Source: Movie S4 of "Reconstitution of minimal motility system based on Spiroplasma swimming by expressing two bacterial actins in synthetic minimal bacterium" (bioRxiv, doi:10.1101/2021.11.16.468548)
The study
Spiroplasma are wall-less helical bacteria that swim by switching the handedness of their cell helix. Their internal ribbon-like cytoskeleton comprises fibril protein and five classes of MreB, a bacterial actin (SMreB1 to 5). The authors put Spiroplasma eriocheiris genes for these proteins into JCVI-syn3.0B (syn3B), a synthetic near-minimal bacterium that is normally roughly spherical and non-motile, to test what they do to cell shape and behaviour.

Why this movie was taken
It is part of examining each protein's role, here by expressing one at a time. Phase-contrast microscopy; there is no fluorescent marker and cells look dark on grey. Seven labelled panels: top row, syn3B original (without added Spiroplasma protein), MreB1, MreB2, MreB3; bottom row, Fibril, MreB4, MreB5. The black panel at bottom right is empty. MreB1 to MreB5 in the labels are SMreB1 to 5. The printed clock runs from 0.0 to 4.9 s over 147 frames (about 30 frames per second). Scale bar 3 µm.

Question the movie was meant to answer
Does any single Spiroplasma protein, expressed alone, change the shape or movement of syn3B cells compared with the original strain, and if so, how?

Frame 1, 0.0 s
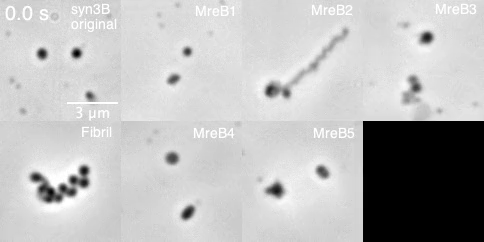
Each panel holds mycoplasma-derived syn3B cells, bounded by a single membrane with no peptidoglycan wall, so membrane tension tends to round them up unless something inside holds another shape. In Spiroplasma, that something is a ribbon of fibril protein and SMreBs running along the cell. SMreBs, as bacterial actins, are thought to polymerise using ATP, and switching of the ribbon's handedness is thought to send kinks down the body that drive swimming. Here each protein is tested without its partners, to see whether any one can bend or move a cell that normally does neither.

At the start, the original cells are compact bodies about half a micrometre across, and those with SMreB1, 3, 4 or 5 look broadly similar, round to oval, some paired or clumped, perhaps dividing or merely adhering. Two panels stand out. Beside rounded bodies, the SMreB2 strain has a thin, nearly straight, slightly wavy or beaded filament about 5 µm long. The fibril strain forms a bent chain of round bodies in a zigzag, each as dark as a whole original cell, which favours adhering or incompletely separated cells; a short, coarse helix seen from the side could look similar. Plain syn3B cells divide fairly normally, but some are linked in chains or spread thin tentacles (PMC11925241), so neither form can yet be credited to the added protein. Movement cannot be judged from one frame.

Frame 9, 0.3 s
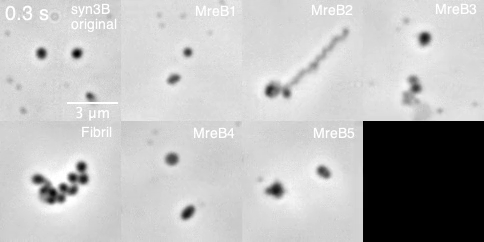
The cells are jostled by thermal collisions with the surrounding medium, and none yet shows swimming. Original cells and those with SMreB1, 4 or 5 keep their shapes and barely shift, while the upper SMreB3 cell moves only about 0.1 µm. A freely suspended half-micrometre sphere would be expected to wander several times farther in 0.3 s, so many of these cells are probably held to or near the glass, which could also mask a weak force.

The SMreB2 filament stays straight, with no bend or kink travelling along it. If SMreB2 polymers are supporting that shape, they are not visibly deforming it now.

The fibril-strain cluster moves most, turning by roughly 8° while its ends come slightly closer together. Its round cells keep their order and individual shapes, so a loosely tethered cluster turning, tilting or flexing passively explains this better than handedness switching. So brief a drift cannot exclude an active contribution.

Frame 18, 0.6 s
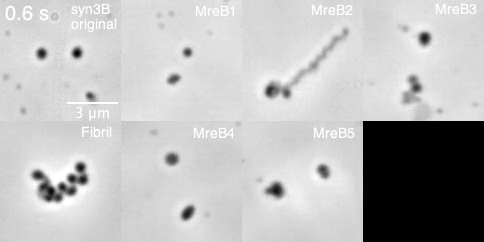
Brownian jostling still accounts for all the movement, and no strain has begun to swim. Tiny particles around the SMreB3 and SMreB4 cells wander by several tenths of a micrometre while the cells beside them hardly shift. The medium is therefore fluid enough for free objects to move. The particles' smaller size explains part of the difference, but the contrast strengthens the idea that many cells are held to the glass.

The fibril-strain cluster reverses, swinging back by about 6° and undoing most of its first turn, as a passively rocking body can. Its ends draw about 0.2 µm closer and then part again, leaving them only about 0.1 µm nearer than before. Its cells stay round and in order, so the cluster is probably wobbling on a loose attachment. One oval SMreB5 cell also turns on the spot by roughly 20° without bending, as a loosely held body would.

The SMreB2 filament keeps its beaded outline in place. Whatever sets that shape, no wave runs along it. The original cells are likewise unchanged.

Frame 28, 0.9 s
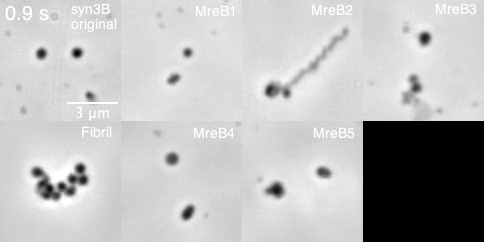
The oval SMreB5 cell is now turning freely about a nearly fixed centre, which points to rotational Brownian motion of a loosely tethered body. It wavers back and forth, then swings further late in the interval, leaving its long axis about 40° from where it was. A free body this small could be turned at least that far by heat alone in 0.3 s, and the cell does not bend or travel, so no SMreB5-driven motor is needed. Its neighbouring clump stays put.

The fibril-strain cluster behaves similarly. Its ends approach by roughly 0.2 µm and then separate again, while its tilt wavers before a late turn of about 6°. This reversal weakens any reading of the earlier end-to-end shortening as active contraction, and favours passive flexing at cell contacts or tilting out of the focal plane.

The SMreB2 filament remains straight, with no travelling kink. Cells of the original strain and those with SMreB1, 3 or 4 show no swimming or shape change.

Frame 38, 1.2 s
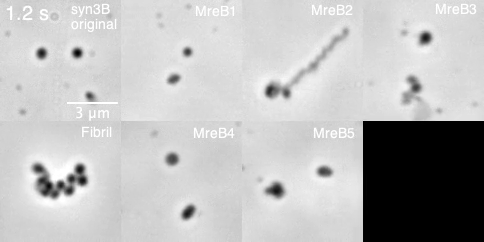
Thermal jostling is still enough to explain everything, and no strain has started to swim. The fibril-strain cluster rocks about 6°, mostly as a gradual turn. The cells at one end rise by roughly 0.2 µm while those at the other end hardly shift, so the cluster is probably pivoting near a loose contact on that quieter side. Heat alone could turn a free body about 2.5 µm wide by at least this much in 0.3 s. Its cells stay round and in order, and the gap between its ends changes by no more than about 0.1 µm, so there is no sign of fibril curling the chain.

The oval SMreB5 cell swings by about 15° and then tilts slightly back, its centre almost fixed. That reversal fits rotational Brownian motion better than a directed rotor. The SMreB2 filament remains straight and wave-free, so its shape, whatever produces it, is static on this timescale. Cells of the other strains keep their places.

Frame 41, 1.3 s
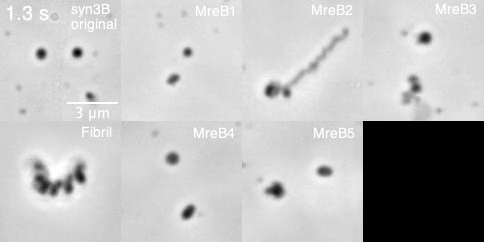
The fibril-strain cluster is tipping out of the focal plane, so its motion is three-dimensional rather than only a pivot across the glass. Over about 0.1 s, the cells at both tips of the U blur progressively while those along its base stay sharper, as if the group were rolling about an axis through the base. The distance between the tips holds at about 2.5 µm and the cells keep their order, so nothing suggests the chain is curling. The cells' smeared, elongated look is mostly defocus from the tilt, not fibril reshaping them.

A tilt of only 20° or so would probably defocus the tips this much, within reach of thermal rotation. Any tether is therefore loose, and more likely near the base than on the quieter side I suggested earlier.

The SMreB2 filament stays straight, the oval SMreB5 cell barely turns, and the original cells and other strains show no swimming.

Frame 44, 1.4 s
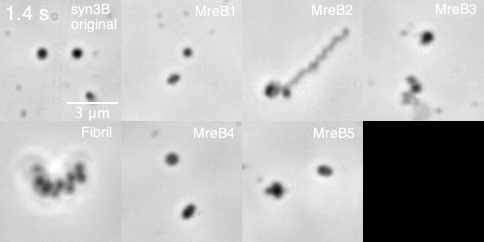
The fibril-strain cluster is now leaving the focal plane as a whole. At 1.3 s the cells along its base were still sharp, but over about 0.1 s they too lose contrast steadily while the bright halo spreads around the entire group. The cluster is therefore probably drifting toward or away from the glass as well as tilting, and the base is not the fixed hinge I suggested, so any tether must be slack or absent. Heat alone could shift a body this size by a few tenths of a micrometre in that time, enough to defocus it. Its tips stay about 2.5 µm apart and its cells keep their order, so fibril is not visibly curling or shortening the chain.

The oval SMreB5 cell tilts about 10° on the spot, and the upper SMreB3 cell shifts roughly 0.1 µm without continuing in that direction, both consistent with jostling. The SMreB2 filament stays straight, and the other strains match the non-swimming original.

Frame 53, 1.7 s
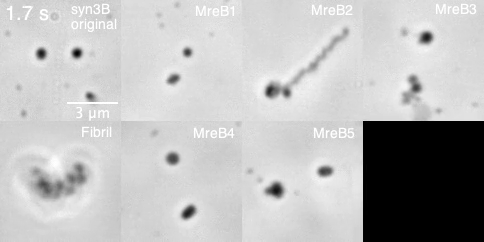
The fibril-strain cluster drifts further from the focal plane and then pauses, as a passively wandering body would and a steady swimmer would not. Its halo spreads and its cells lose contrast until about 1.6 s, after which both hold nearly steady. The arm with the heavier clump blurs more, while individual round cells in the other arm stay distinguishable, so the cluster is probably also tilted from arm to arm. Its tips separate by about 0.2 µm and return, and the whole group turns only 3 to 4°. A slack tether reaching its limit could explain the pause, but so could chance. Fibril shows no sign of making the chain coil, though fine bending would now be hidden by defocus.

The oval SMreB5 cell swings about 20° and then part-way back without travelling, again like thermal rotation. The SMreB2 filament stays straight and wave-free even though it is in focus, and cells of the other strains, like the original, keep their shapes and places.

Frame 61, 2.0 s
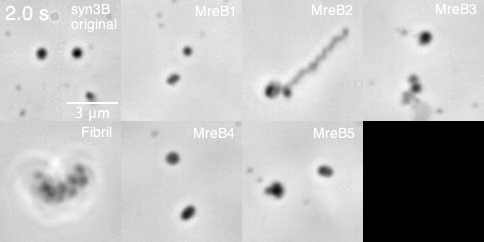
The fibril-strain cluster has stopped drifting out of focus and hangs at about the same depth for the whole interval, more like a passive body than one under propulsion. Its halo stays broad while it turns only about 2°. Several round cells, including the one at the tip of the heavier arm, become slightly easier to tell apart, probably because the cluster has tilted a little. The tips come closer by only about 0.1 µm, no more than in earlier reversible wobbles, so fibril is not visibly coiling the chain. The longer pause makes a slack tether somewhat more plausible, though a free cluster could linger this long by chance.

The oval SMreB5 cell tips about 10° one way, then swings back through level to a similar tilt the other way. It reverses without travelling, as rotational Brownian motion would. The SMreB2 filament remains straight and still, and cells of the other strains keep their shapes and positions, like the original.

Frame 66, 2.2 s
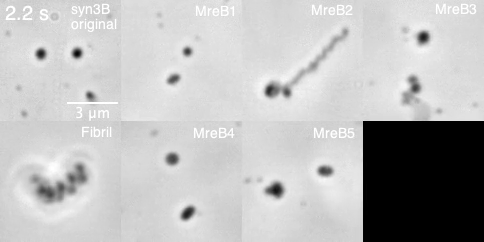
The fibril-strain cluster is starting back toward the focal plane, reversing its earlier departure as a passively wandering body could. It hangs at nearly the same blur for most of the interval, then sharpens slightly over about the last 0.1 s, with the lighter arm and base resolving into a row of distinct round cells while the tip of the heavier arm stays blurred. Most of the lost sharpness has yet to return. The cells keep their order, which supports defocus rather than fibril reshaping as the cause of their smeared look. The cluster also turns about 5°, and its tips move apart by roughly 0.2 µm. That is the opposite of coiling and no larger than earlier reversible wobbles, though the blurred tip makes the distance uncertain. Either thermal motion alone or a slack tether could allow this return.

The oval SMreB5 cell rotates about 10° back toward level without travelling, and the upper SMreB3 cell shifts only about 0.1 µm. The SMreB2 filament stays straight and wave-free, and cells of the original and remaining strains show no swimming or shape change.

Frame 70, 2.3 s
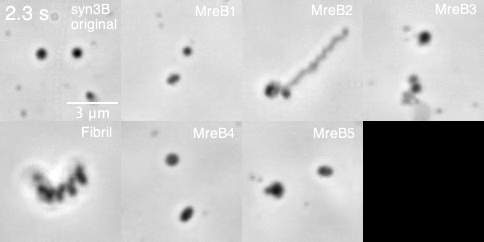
The fibril-strain cluster continues back toward the focal plane, sharpening steadily over about 0.13 s without overshooting. Its cells darken and the halo contracts, most clearly along the base and lighter arm, while the tip of the heavier arm stays faint and so probably still lies at a different depth. Two round cells at the lighter tip now merge into one oblique dark body, and the base shows slanted pairs. Because this appears as the cluster refocuses, it more likely reflects cells overlapping as the group tilts than fibril elongating or coiling them, though a fixed zigzag packing is possible. The tips close by only 0.1 to 0.2 µm, undoing the last separation. Passive drift, with or without a slack tether, remains sufficient.

The oval SMreB5 cell tips about 10° without travelling, while small particles beside its clump wander, as heat would make them. The SMreB2 filament stays straight and wave-free, and cells of the other strains, like the original, show no swimming or shape change.

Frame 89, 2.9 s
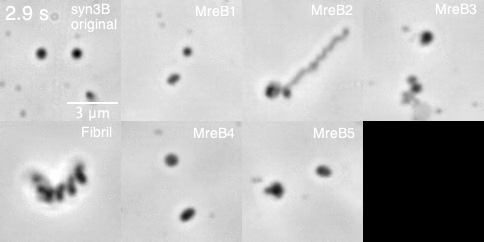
The fibril-strain cluster has settled at nearly one depth, so its return toward focus was not the start of sustained travel. Over about 0.6 s its base and lighter arm stay fairly sharp and the heavier arm's tip stays blurred, so the cluster is still tilted. Its tips remain about 2.5 µm apart. The slanted pairs along the base persist with little change in order or angle, so they are not a momentary effect of refocusing. They repeat every 0.7 to 0.9 µm, which fits a stable zigzag packing of cells stacked through a fixed tilt. Slightly defocused Spiroplasma helices also appear as a row of dense segments, about 0.7 µm apart (PMC9582952), so a fixed, coarse helix cannot be excluded, though separate round bodies seen in focus favour cells. Either way the form is static, and fibril is not visibly winding or unwinding it.

Elsewhere, heat still suffices. The lower SMreB4 oval wavers back and forth on the spot, ending roughly 15° from its starting angle, and the SMreB5 oval tips by a similar amount near the end; neither bends or swims away. The upper SMreB3 cell shifts just over 0.1 µm. The SMreB2 filament's small bumps stay in place, so no wave is passing along it, and the original cells are unchanged.

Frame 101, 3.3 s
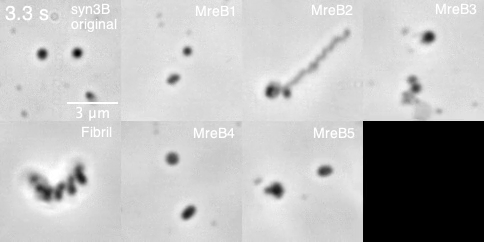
The fibril-strain cluster holds its shape and depth for another 0.4 s. Its tips stay about 2.5 µm apart, the heavier arm remains blurred, and the slanted pairs keep their order and angle. The packing is therefore stable for about a second, as expected if neighbouring cells adhere or have not fully separated. If fibril does assemble inside them, it is not winding the chain or driving it on its own.

The oval SMreB5 cell turns about 25°, quickly to near level, then after a pause into the opposite tilt, while its centre moves only about 0.1 µm. The lower SMreB4 oval wavers and ends slightly steeper, and a particle beside it wanders several times farther than the cell does. Irregular turning without bending or travel still points to heat acting on loosely held bodies.

The SMreB2 filament makes its first visible movement. At about 3.2 s its far tip steps sideways by about 0.1 µm within roughly 0.1 s and stays there, while the rest of the filament and the round bodies at its other end keep still. A short end segment probably slipped to a new contact with the glass; a kink driven by SMreB2 should have run on along the body, and none does. The remaining strains, like the original, show no swimming or shape change.

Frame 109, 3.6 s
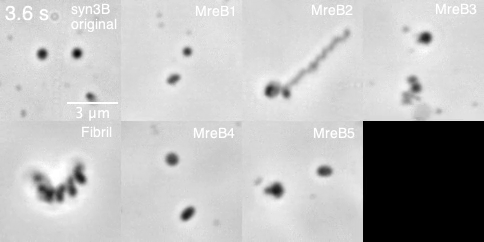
The fibril-strain cluster flexes or tilts a little, narrowing its U by roughly 0.2 to 0.3 µm, at the upper end of its earlier reversible changes. Most of the closing comes from the heavier arm moving inward, gradually and unevenly, while the base and lighter arm keep their slanted pairs in order. The heavier tip is still blurred, so rotation out of the focal plane could produce the same apparent shortening. Passive bending at cell contacts is equally plausible. If fibril were bending the chain actively, the closing should continue or repeat, and one small change shows neither.

The upper SMreB3 cell holds its place and then, late in the interval, shifts about 0.2 µm as its slightly pointed side starts to swing round. Shift and turn together suit a loosely held cell rolling under thermal force. The oval SMreB5 cell again rocks by about 10° around a nearly fixed centre. The SMreB2 filament remains straight and wave-free, its tip resting in its new position, and the original and remaining strains show no swimming or shape change.

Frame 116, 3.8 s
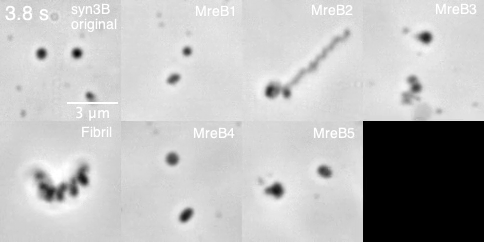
The fibril-strain cluster stops closing, so its earlier narrowing was not the start of sustained contraction. Its tips hold their spacing and then end roughly 0.1 µm farther apart, partly undoing that change. The group also turns about 5° and steps sideways by about 0.1 µm toward the lighter arm, while the slanted pairs keep their order. This favours passive flexing or tilting, with the cluster jostled as one adherent body, over repeated bending by fibril.

The oval SMreB5 cell stays near level until about 3.7 s, then tips 20 to 30° in about 0.1 s with its centre nearly fixed. Its outline also becomes shorter and rounder. Because this comes with the turn, the cell has probably tilted partly end-on rather than been reshaped by SMreB5, and rotational Brownian motion could do this.

The upper SMreB3 cell finishes rolling within the first 0.1 s, its pointed side having swung by some 45 to 50° in all, and then holds that angle, again like a thermally turned body and not a steady rotor. The lower SMreB4 oval shifts about 0.1 µm without bending. The SMreB2 filament remains straight and wave-free, and the remaining strains, like the original, show no swimming or shape change.

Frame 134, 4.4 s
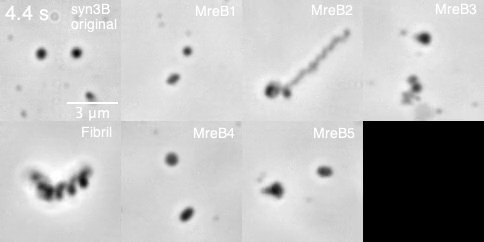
The fibril-strain cluster rocks and opens, as a loosely connected body would under thermal forces. It turns roughly 5° by about 4.0 s and holds there, then between about 4.2 and 4.3 s swings back by 7 to 9°, slightly past its starting angle, where it stays. Its U also becomes shallower, its tips ending about 0.2 to 0.3 µm farther apart, which undoes the narrowing seen around 3.6 s. The slanted pairs keep their order, so cells stay attached while the chain flexes at its contacts or tilts; the blurred heavier tip makes these hard to separate. A reversal of this size argues against fibril progressively coiling the chain.

The oval SMreB5 cell turns from its tilt to level by about 4.0 s, wavers slightly past it and returns, regaining its longer outline. That recovery supports the earlier rounding as an end-on view, not reshaping by SMreB5.

The upper SMreB3 cell shifts only about 0.1 µm. The SMreB2 filament stays straight, with its bumps in place, and the other strains, like the original, neither swim nor change shape.

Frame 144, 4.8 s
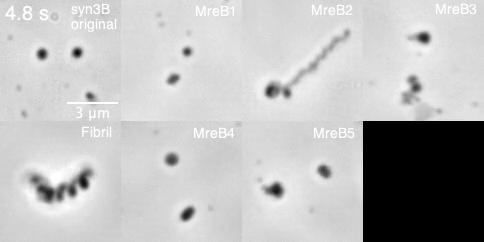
The fibril-strain cluster flexes or tilts again and recovers. Its tips draw about 0.2 to 0.3 µm closer by 4.5 s, stay there until about 4.7 s, then return to their starting distance while the slanted pairs keep their order. This repeat looks irregular and reversible, as thermal motion of an adherent chain would be, with no progressive coiling or net travel.

The oval SMreB5 cell stays near level until 4.7 s, then tips about 40° and looks shorter, probably turning partly end-on again. A particle beside the upper SMreB3 cell comes to its pointed side and gives it a tail; contact or overlap explains this better than a new protrusion.

The SMreB2 filament's bumps stay fixed. They could be beads or a shallow static helix, which this view cannot separate. So far no strain swims. SMreB2 and fibril cells show distinctive forms, but so few cells, without expression data, cannot tie those forms to the proteins.

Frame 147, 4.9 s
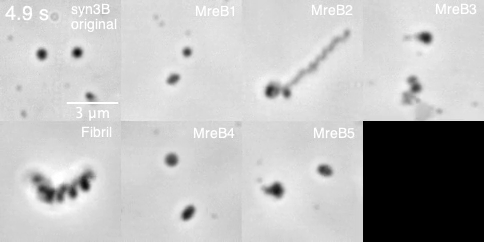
No single protein has made a cell swim by the end of the recording, and the last 0.1 s shows only thermal motion. The oval SMreB5 cell turns roughly 20° back toward level and partly regains its longer outline while its centre stays nearly fixed, which again fits an end-on tilt being undone rather than reshaping.

The upper SMreB3 cell's tail thins as its particle moves about 0.3 µm outward and the cell about 0.1 µm the other way. This separation supports brief contact with a particle, though a thin strand between them cannot be excluded. The fibril-strain cluster holds its bend and slanted pairs, and the SMreB2 filament stays straight with its bumps fixed.

Over 4.9 s, SMreB1, 3, 4 and 5 cells broadly resemble the original, while the SMreB2 and fibril forms differ but make no active movement. In other work on syn3B, particular SMreB pairs restore helicity switching, and MreB4 or MreB5 alone at much higher levels gives helices that do not move (PMC13310577). Here too, force probably needs partners, while dose could explain why SMreB4 and 5 leave shape unchanged. The rule may depend on host and species: in Mycoplasma capricolum, S. citri MreB5 or fibril alone gave some kinking helices (PMC9663586). Surface attachment could also hide weak activity.

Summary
Syn3B cells lack a wall, so membrane tension tends to round them unless something internal holds another shape. In Spiroplasma, a fibril and SMreB ribbon sets the helix, and switching of its handedness is thought to drive swimming. Here each protein acted without its partners, and no cell swam in 4.9 s.

Original, SMreB1, 3, 4 and 5 cells stayed round, oval or clumped. The SMreB5 oval turned irregularly about a nearly fixed centre (0.9, 3.8, 4.8 s), and the upper SMreB3 cell rolled by some 45° near 3.6 s, as thermal rotation would turn loosely held cells. The SMreB2 filament, about 5 µm long, stayed straight with no travelling kink; only its far tip moved, stepping about 0.1 µm aside at 3.2 s.

The fibril-strain chain of round cells rocked to and fro from the start, left focus from 1.3 s, began returning by 2.2 s and stayed tilted. Its tips went from about 2.9 µm apart at 0.0 s to 2.5 µm at 1.2 s and roughly 3 µm at 4.9 s. That reversible flexing or tilting, without progressive coiling, fits passive motion.

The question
The movie answers partly. For movement, no single protein produced visible swimming in the cells shown: positions at 0.0, 2.2 and 4.9 s differ only by jostling, and the fibril chain's excursion reverses. The test is sensitive enough to catch vigorous swimming: in the study's companion movie of SMreB pairs, a cell with SMreB5 and 4 kinks repeatedly and moves about 5 µm in 5 s. Surface attachment and the short recording could still hide weak or rare activity.

For shape, two strains differ from the compact original in every frame: SMreB2 has a thin, wavy filament, and fibril has a chain of round cells (clearest at 0.0 and 1.2 s). SMreB1, 3, 4 and 5 show no clear change. Causation remains open. There are few cells per strain and no expression data here, and plain syn3B cultures contain some chains and cells with tentacles (PMC11925241). Dose may matter: in later work, MreB4 or MreB5 alone at much higher levels gave syn3B helices that did not move (PMC13310577), and in M. capricolum, S. citri MreB5 or fibril alone gave some kinking helices (PMC9663586).

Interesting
1. The SMreB2 filament's bumps are unevenly spaced, roughly 0.6 to 1.2 µm apart, and keep their places except where the tip stepped. Much of the bumpiness is the filament's axis swinging about 0.05 to 0.1 µm from side to side, which leans toward a static, irregular wave or shallow helix held by SMreB2 polymers over a string of small undivided bodies. My confidence is low. Cryo-electron tomography, focal series and counts across many cells with and without induction would separate them.

2. Fibril-strain bodies pack in a zigzag, already visible in focus at 0.0 s and retained through tilting, so I am fairly sure the arrangement is real. It could mean persistent adhesion or incomplete separation. The slanted segments, 0.7 to 0.9 µm apart, also resemble a defocused helix (Spiroplasma pitch is about 0.7 µm, PMC9582952), though bodies as dark as whole cells favour a chain; a role for fibril is a guess. Focal series and membrane dye would tell chain from helix, photobleaching would test shared cytoplasm, and strain counts would test dependence on fibril.

3. The SMreB5 oval turns freely while its centre barely moves, suggesting a single loose attachment, perhaps through membrane adhesion. I am moderately sure it is tethered, less sure how. Passivated glass, gentle flow and comparison of its rotational statistics with energy-depleted cells would test both tethering and hidden activity.

